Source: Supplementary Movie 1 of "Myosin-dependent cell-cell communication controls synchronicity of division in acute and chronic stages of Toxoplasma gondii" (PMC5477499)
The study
The authors study the myosin motors of this intracellular parasite, which multiplies inside a vacuole in its host cell, and ask how parasites sharing a vacuole relate to each other during growth and division.

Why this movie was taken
It is a photobleaching (FRAP) experiment on type I ΔKU80 tachyzoites, the control strain. Green is a soluble fluorescent protein in the parasites (GFP in the text; the panels are labelled KU80-KO/YFP). There are three panels, in which one, several or all parasites of a vacuole are bleached. In the opening frame, the red box S1:1 marks the bleached area and the other numbered boxes mark measured areas. The stated protocol is three images, two bleaches at full 488 nm laser power, then an image every 5 or 10 s. The clock in the last frame reads 03:25, apparently min:s; by then only the left panel shows an image. No scale bar is visible in the frames shown.

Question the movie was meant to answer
After bleaching, how does fluorescence change over time in the bleached area, in other parasites of the same vacuole, and in other vacuoles?

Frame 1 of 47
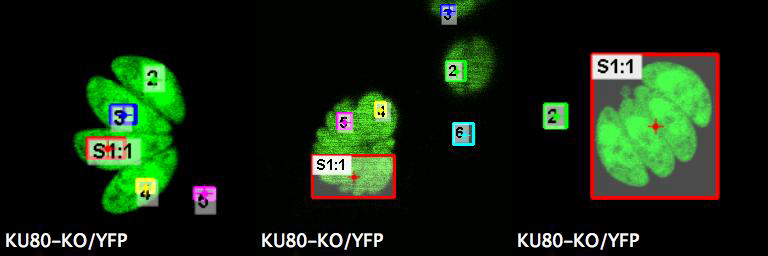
These are Toxoplasma tachyzoites, each multiplying with its siblings inside a parasitophorous vacuole in an unlabelled host cell. Tachyzoites divide by endodyogeny: two daughters form inside a mother and consume her. In other work, siblings often stay gathered at their basal ends around a residual body left over from division. Whether that arrangement keeps their cytoplasm continuous is the question here.

The soluble fluorescent protein can report this because it diffuses through any open cytosol but should not cross an intact plasma membrane. Bleaching destroys the fluorophore, so a quick return needs unbleached protein flowing in, while new synthesis and maturation would take far longer than these few minutes. If siblings are joined, a bleached parasite should refill as its neighbours dim; if they are sealed, it should stay dark. Bleaching a whole vacuole tests for supply from outside it.

The parasites now look unbleached. All four visible siblings in the first vacuole are similarly bright, fanning out from one side, where their bases probably meet. In the fully targeted rosette, the reporter fills each body, with brighter ovals that are probably nuclei and small dark patches that are probably organelles excluding it. Clefts separate the bodies, but no connection is resolved, so only the bleach can reveal one.

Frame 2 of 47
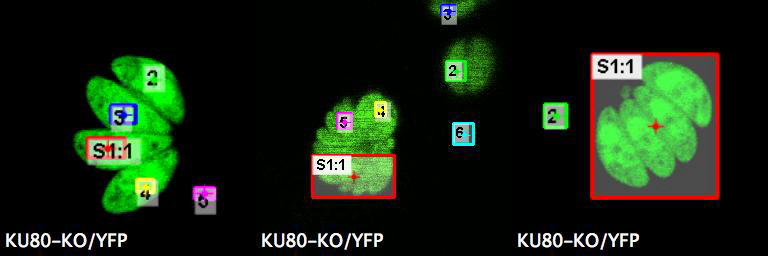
The parasites are still in their resting, unbleached state. In all three vacuoles the tachyzoites keep their positions and the reporter keeps its level, with only scan noise differing between the two images, and the neighbouring vacuoles in the partly targeted field are equally steady. So ordinary imaging light is not visibly destroying the fluorophore from one image to the next, and the siblings are not gliding or visibly reshaping. This gives a stable baseline for judging a later loss or gain.

The similar brightness of siblings within the first vacuole remains ambiguous. A shared cytoplasm would even out the protein, but clonal sisters carrying the same transgene, and probably inheriting similar shares of their mother's cytosol, could also match if fully sealed from one another. At steady state any exchange would be invisible, because equal numbers of fluorescent molecules would move each way; bleaching is needed to create an imbalance.

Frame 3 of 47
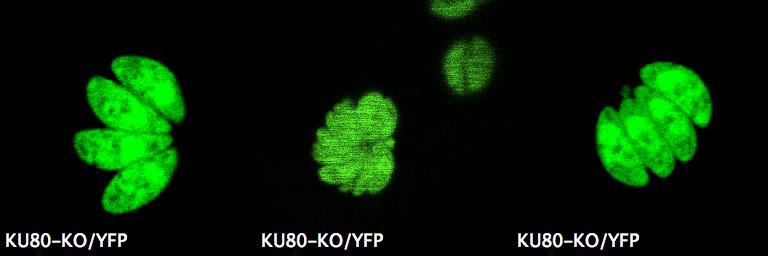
The tachyzoites are still at their pre-bleach steady state, but this view adds no new time point. Once the box overlays are removed, the fine pattern of signal inside the siblings is the same as in the opening view, so the same scan is probably being shown again, and it cannot extend the baseline.

With the boxes gone, the polarity of the siblings is easier to read. In the fully targeted vacuole, the bright ovals, probably nuclei that the small soluble reporter enters through nuclear pores, sit toward the same end of the parasites. Tachyzoite nuclei usually lie central to basal, so that end is probably basal. A small, faint fluorescent globule lies beside it, perhaps a residual body holding parasite cytosol, though it could be a sibling's tip caught by the optical section. In the partly targeted vacuole, many lobes radiate around a dimmer centre, as in a rosette. Neither arrangement yet shows that protein passes between siblings.

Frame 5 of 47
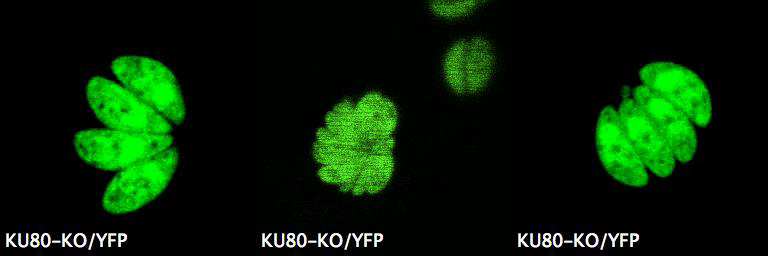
The tachyzoites remain at their unbleached steady state. No body in any of the three vacuoles has lost the reporter: the siblings of the first vacuole and the rosette stay within about 2% of their level in frame 3, and the neighbouring vacuoles are equally steady. Because the first two views show the same scans as frames 3 and 4, this is probably the third and last image of the stated three-image baseline, at least for the first and fully targeted vacuoles.

Inside the still outlines, the small dark patches that exclude the reporter differ somewhat between images, for example near the narrow, probably basal, end of one sibling in the first vacuole. These may be organelles or vesicles drifting through the optical section, but noise and slight focus shifts could also contribute, so I would not call it directed transport. The nuclei are close to the display's upper limit, so the dimmer cytosol is the better reference for later losses. The steady signal still cannot distinguish connected siblings from sealed ones.

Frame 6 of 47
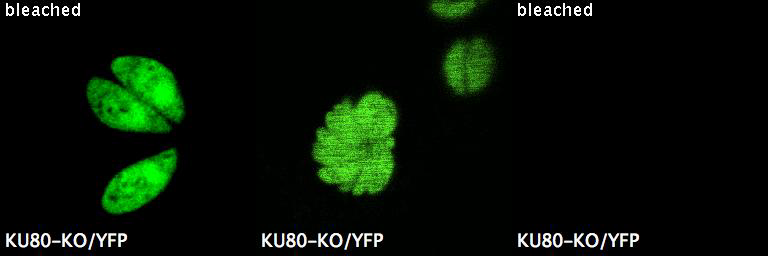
The bleach has now created the imbalance the test needs. In the first vacuole, one of the two middle siblings has lost its reporter signal from end to end, nucleus included, leaving a parasite-shaped gap. The tachyzoite itself is presumably still there, with its fluorophores destroyed but its membranes probably intact. Laser exposure, helped by fast diffusion within its own cytosol, can explain so complete a loss, though the display's black level would hide a very faint remainder.

Its three siblings stay bright enough to act as donors, but they have not escaped. The other middle sibling has lost about a third of its signal along its whole length, while the outer two have lost roughly a tenth. The outer sibling on the other side touches the bleached one yet loses least, so closeness alone does not explain the pattern. Some protein may already have passed between the middle pair during the bleach, but scattered bleaching light could also do this. Even so, the siblings have not equalized, so they are either sealed or joined through something narrow enough to slow exchange.

In the fully targeted vacuole every parasite has gone dark, along with the small globule, leaving no visible internal reserve. The globule's loss does not show a connection, since the bleach probably covered it too. The partly targeted vacuole and its neighbours are still unbleached.

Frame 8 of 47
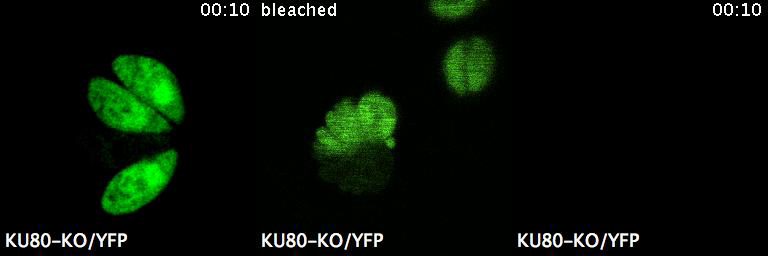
In the first vacuole, the bleached tachyzoite is starting to regain reporter: it looked empty at 5 s, and by 10 s a faint speckle fills part of its place between the siblings, at only a few percent of its original level. If this persists and grows, the likeliest source is unbleached protein from its neighbours, because seconds are too short for new synthesis. All three neighbours have lost a further 7-11% since the bleach image, which fits supply, although repeated scanning could also contribute. Some YFP can also recover spontaneously from a dark state, but the fully bleached vacuole shows no comparable return at 10 s, which argues against that.

The partly targeted rosette has now been bleached. About two-fifths of it has dropped to a weak residual signal, about 15% of its earlier level, while the rest and a small globule at the margin stay bright, as do the neighbouring vacuoles. The residue could be incomplete bleaching, out-of-focus siblings or early inflow. The remaining siblings have lost about a fifth of their signal, which could reflect stray bleaching or protein already leaving for their bleached sisters. The neighbouring vacuoles lose little.

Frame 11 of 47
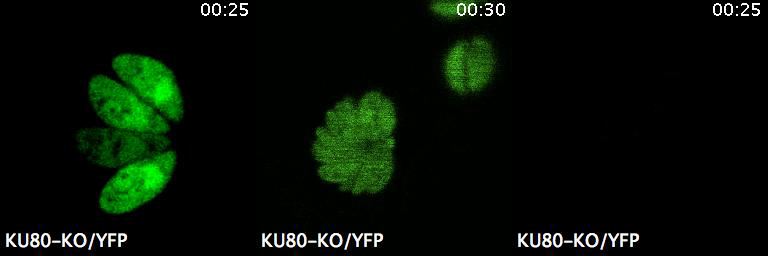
Siblings within a vacuole are exchanging cytosolic protein. In the rosette, the unbleached parasites dim by about a quarter from the bleach image as the bleached ones brighten more than threefold, and by 30 s the two parts nearly match. Neighbouring vacuoles stay within about a tenth of their level, so general fading cannot explain the donors' loss. Diffusion within individual parasites cut by the bleach boundary may contribute, but refilling reaches the lobes farthest from it, so protein must be passing between bodies. Most of the levelling comes in the first 10 s, as expected when a concentration difference drives diffusion. The marginal globule dims later, perhaps because its connection is narrower.

The tentative return in the first vacuole is now confirmed. The bleached tachyzoite refills along its whole length, with its shape intact, and its nucleus is already brighter than its cytosol, while all three sisters keep dimming. At 25 s it is still at about two-fifths of their mean. Its apical quarter trails the rest, which is what entry from the basal end would give, but this dim region is also where low signal is most easily lost. The slower equalization than in the rosette suggests more restricted passages, though geometry and the number of donors also differ. The fully bleached vacuole stays dark, arguing against spontaneous recovery or rapid synthesis. The route itself remains unresolved; a basal connection is likely.

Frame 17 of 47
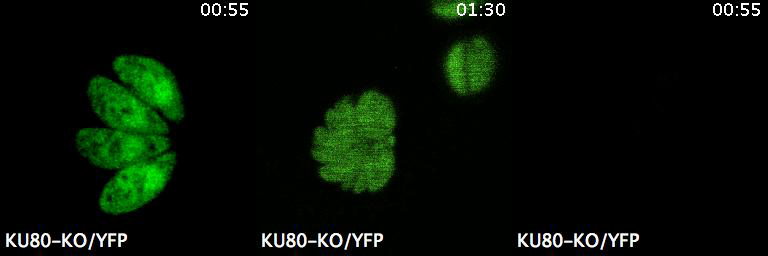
The first vacuole is approaching equilibrium but is not there yet. From 25 to 55 s its bleached tachyzoite nearly doubles its reporter and reaches about four-fifths of its sisters' mean, while all three sisters dim by roughly a tenth, as expected if they share a limited pool of protein. No unbleached vacuole is in view to measure scan fading there, but fading cannot explain the opposite gain in the recipient. The other middle sibling is nearest its level, while the outer two stay brighter, especially over their nuclei. That middle pair may be more directly connected, though its donor already lost about a third of its signal at the bleach, and scattered light may have caused part of that.

The recipient's nucleus, already brighter than its cytosol at 25 s, is now a clear oval, so imported reporter is also entering the nucleus, probably through its pores. The dark organelle-like patches remain, arguing that its internal compartments survived.

The rosette has plateaued, staying nearly even to 90 s without regaining its original brightness, while neighbouring vacuoles keep theirs. The fully bleached vacuole remains dark at 55 s. Exchange is therefore confined to siblings, with no detectable supply between vacuoles.

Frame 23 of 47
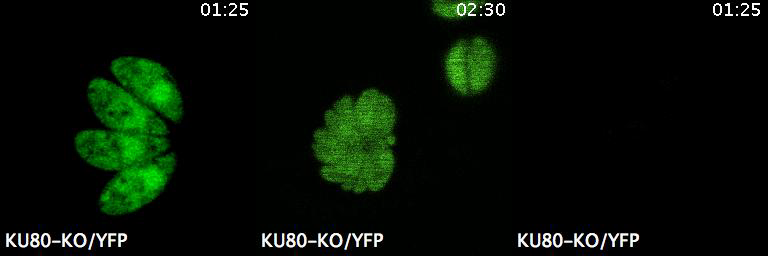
Reporter redistribution in the first vacuole has slowed but continues. From 55 to 85 s the once-bleached tachyzoite gains about 15% more and comes within a few percent of the other middle sibling, its nucleus again brighter than its cytosol as in the unbleached parasites. Net flow falls as concentrations converge, but the open route could still carry molecules equally in both directions. The middle donor has stopped falling, while the outer two siblings are still brighter than the middle pair by about a tenth. The two middle siblings have therefore matched each other before matching the outer two, which is what a more direct connection between them would give. The middle donor's unequal loss at the bleach is another possible reason.

The rosette stays even to 150 s. Its marginal globule, which lagged at first, has settled back to about its pre-bleach ratio to the parasites, so it probably belongs to the same pool. The neighbouring vacuole holds its level, and the fully bleached one is still dark at 85 s, when the single bleached sibling has regained most of its final signal. Siblings' refilling therefore still depends on unbleached sisters.

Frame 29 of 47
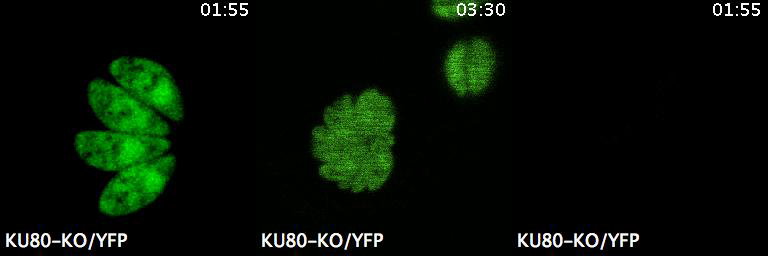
The siblings complete their levelling here. From 85 to 115 s the once-bleached tachyzoite gains about another 10% and reaches the mean of its sisters, about 115 s after it was emptied. The other middle sibling also rises slightly, by about 5%, while the outer two hold or fall a little. This fits protein still moving slowly from the outer siblings to the middle pair, which had already matched each other. Two speeds of exchange, faster within the middle pair and slower with the outer ones, would explain this, but a small change in focus could produce differences of this size. The recipient's nucleus is now as bright as those of the outer siblings, so nuclear and cytosolic pools have both refilled.

The rosette's parasites stay matched to 210 s. They began about 60% brighter than the neighbouring two-parasite vacuole and now sit at about its mean level. This fits a fixed number of surviving fluorophores shared among the siblings, with no detectable replenishment by synthesis or from outside. The fully bleached vacuole supports this, still dark at 115 s.

Within the first vacuole's parasites, small reporter-excluding patches change between images while nuclei and outlines hold. Organelles are probably shifting through the section, so the cells look alive and intact, but their motion cannot be tracked at this interval.

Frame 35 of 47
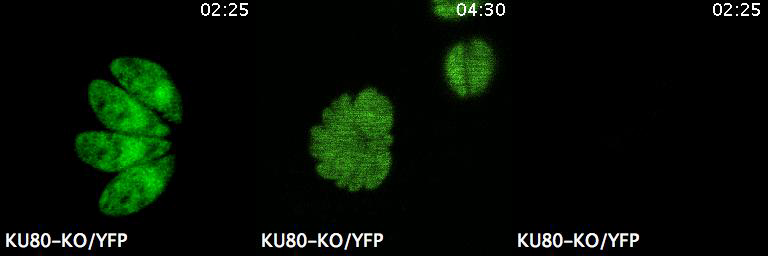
The siblings are now near a shared steady state. In the first vacuole, the once-bleached tachyzoite and the other middle sibling hold their levels from 115 to 145 s, while the outer two fall slightly, by about 4-6%. The middle pair, which was the dimmer pair at 85 s, is now marginally brighter, as it was before the bleach. This may be the end of the slow exchange between the pairs, but mild scan fading or a small focus change could look the same.

The rosette remains even to 270 s, at about the mean level of the neighbouring two-parasite vacuole, which holds steady. The fully bleached parasites show no return by 145 s, so new reporter synthesis, or leakage through the host cell, remains undetectable on this timescale.

One outer sibling's nucleus looks dimmer, but its cytosol has dimmed in proportion, so its nuclear share has not changed and no export from the nucleus is needed to explain it. Reporter-excluding patches keep changing inside stable outlines, as expected if organelles are shifting in intact parasites. The plateau cannot show whether exchange continues, because balanced two-way diffusion would be invisible.

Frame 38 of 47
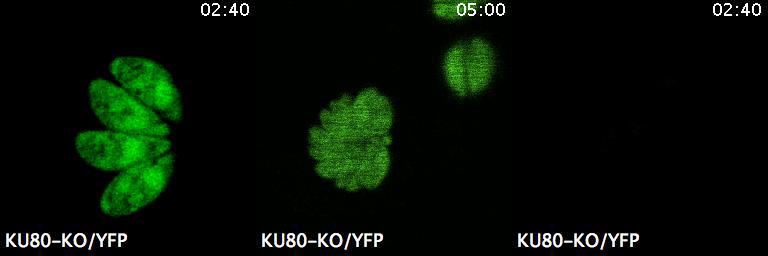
The siblings remain at their shared steady state. In the first vacuole, the once-bleached tachyzoite and its sisters change by no more than about 2% from 145 to 160 s, which is scan noise. The nuclei keep the same brightness relative to the cytosol in each parasite, so the balance between nuclear and cytosolic reporter is also steady.

The rosette stays even to 300 s, at about the mean level of the steady two-parasite vacuole beside it, and the fully bleached parasites show no return by 160 s. With five minutes now covered in the rosette's field, slow supply between vacuoles, if there is any, is too small to detect.

Reporter-excluding patches keep changing within stable outlines, which fits organelles shifting inside intact cells.

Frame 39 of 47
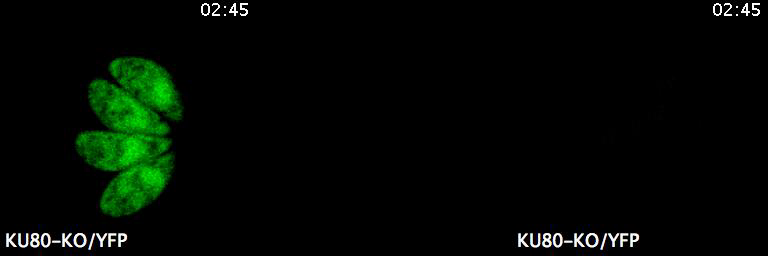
The siblings in the first vacuole remain at their shared steady state. From 160 to 165 s the once-bleached tachyzoite keeps its level and its sisters differ by only 2-3%, no more than scan noise, so no movement of protein between them can be read from this step. The fully bleached parasites are still dark at 165 s, so neither new synthesis nor any outside source has restored detectable reporter.

The rosette and its neighbouring vacuoles did not lose their protein: their recording ended at 300 s, as its clock and label vanish with the cells. The rosette's last state was therefore an even level, about 40% below its start, beside a two-parasite vacuole that kept its own. This fits siblings sharing a pool that neighbouring vacuoles do not detectably replenish. From here no unbleached vacuole is left in view, so any slow, uniform dimming of the first vacuole could not be separated from imaging fade.

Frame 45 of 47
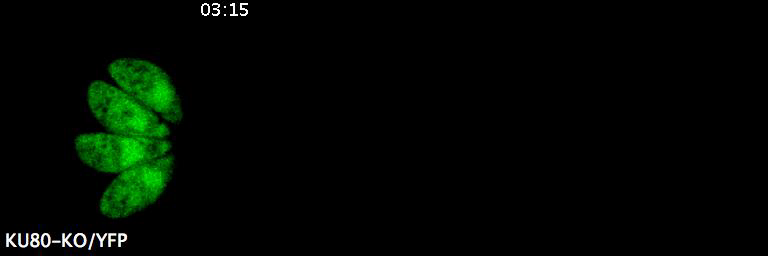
The siblings in the first vacuole stay close to a shared steady state from 165 to 195 s. The middle pair, including the once-bleached tachyzoite, holds its level. The outer sibling next to the middle donor drifts down by about 5%, continuing a slow decline of the outer pair since about 115 s, and the other outer sibling changes less than this. With no matching gain in the middle pair, mild scan fading or a focus change affecting the outer bodies is as likely as protein leaving them.

The fully bleached parasites stayed dark until their recording ended at 180 s. The only return was a trace far below a thousandth of their former signal, which was no higher at the end than at one minute. Three minutes without recovery, well beyond the time the single bleached sibling needed to refill, supports unbleached sisters as its source.

In the middle donor, a few small round spots that exclude the reporter become distinct ahead of the nucleus at about 180 s, stay in nearly the same places through 190 s, then soften. These are probably vesicles or vacuole-like organelles passing through the focal section. Their sharp exclusion shows that the reporter spreads through cytosol and nucleus without entering these compartments.

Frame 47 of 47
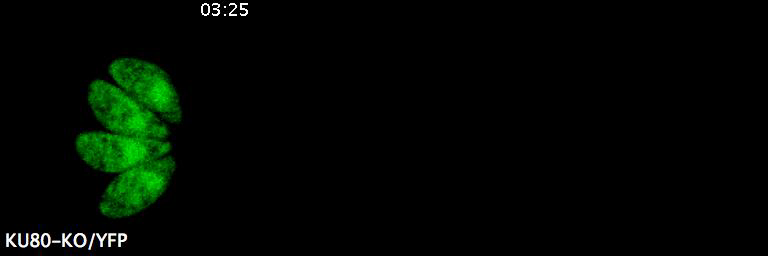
The four siblings end the recording close to a shared steady state. At 205 s the once-bleached tachyzoite is level with or slightly above its sisters, all within about 15% of it, and from 195 to 205 s it keeps its level while small dips in the others stay close to scan noise. The middle pair is again slightly brighter than the outer pair, much as before the bleach, so the protein has returned to about its original distribution at a lower total. A reporter-excluding patch behind the nucleus of the once-bleached sibling weakens and then returns, probably an organelle shifting slightly through the optical section, while all the nuclei and outlines hold.

Taken together, the movie shows that soluble protein moves between siblings of one vacuole within tens of seconds, that the donors dim as they supply it, and that neighbouring vacuoles neither lose nor provide a detectable amount. Growing parasites can therefore share cytosol, which could help sisters stay alike and divide in step, though neither is tested here. The narrow ends converge, but no bridge is resolved between them. Other work on the same strain describes all siblings joined at their basal poles to a residual body containing myosin I (PMC6372287), which would be the likely route here, but this movie does not test a myosin.

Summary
*Toxoplasma* siblings within a vacuole behave as a connected set of cells sharing a pool of soluble cytosolic protein. Before bleaching, the reporter level was steady, so exchange, if present, was invisible. After one of four tachyzoites was bleached, it looked empty at 5 s, began refilling by about 10 s, reached half of its final level at about 30 s and four-fifths of its sisters' mean at 55 s, and matched them at about 115 s. The sisters dimmed as it gained, as expected if diffusion redistributes a fixed number of surviving fluorophores; part of their first drop, at the bleach itself, may be scattered laser light. In the larger rosette, the bleached and unbleached parts nearly matched by 30 s and stayed even, about 40% below the starting level, to 300 s, while neighbouring vacuoles kept theirs. When every parasite was bleached, the vacuole stayed essentially dark to 180 s, arguing against rapid synthesis, spontaneous fluorophore recovery or outside supply. The four siblings stayed close to a shared level to 205 s, with a slow decline of about 8% in the outer two. The narrow, probably basal ends converge, but no connecting bridge was resolved.

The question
The movie answers the question clearly in direction, but only partly in quantity. A bleached parasite recovers if unbleached siblings share its vacuole (frames 6, 8, 11, 17, 23 and 29), and those siblings lose signal. The rosette shows the same levelling from frame 8 to 11, then a plateau to frame 38. Neighbouring vacuoles neither dim lastingly nor detectably supply it. The fully bleached vacuole does not recover through its last images (frames 6 to 42). Other work on this strain likewise found a plateau after about a minute and no recovery when the whole vacuole was bleached (PMC6372287). Exact rates and mobile fractions are limited here by a display that clips bright nuclei and very faint signal, by the lack of a fading control beside the first vacuole, and by one vacuole per condition. The connection's location and any myosin role are not shown.

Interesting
The four siblings may not be equally connected. The other middle sibling lost about a third of its signal at the bleach, against about a tenth in the outer two. The middle pair then matched each other by about 85 s, while the outer two took until about 115 s to reach the same level. A more direct link within the middle pair would explain this, but in this study's MyoI- and MyoJ-knockout recordings siblings also dim at the bleach while the bleached parasites do not refill, so scattered light may have dimmed the middle donor. Confidence is low to moderate. Bleaching each sibling in turn would test it.

The rosette levelled faster than the four-parasite vacuole refilled its one bleached member. Sibling connections may differ in width or number, but donor number, geometry and diffusion within partly bleached parasites could also explain it. Confidence is low. Bleaching single whole parasites in vacuoles of two to sixteen, then fitting a diffusion model, would test this.

A small globule at the rosette's margin stayed bright after the bleach, dimmed later than the parasites and regained its usual ratio to them within about a minute. It may be a residual body joined by a narrow neck, or a sibling's tip. I am moderately confident that it shares the pool, but unsure what it is. Bleaching it alone, then examining the same vacuole by electron microscopy, could decide.

The refilling tachyzoite's nucleus was brighter than its cytosol from about 15-20 s onward, probably because imported reporter enters quickly through nuclear pores. I am fairly confident that reporter entered, but not why it is brighter there; organelles excluding reporter from the cytosol may contribute. Reporters of graded size would test limits at both pores and sibling connections.

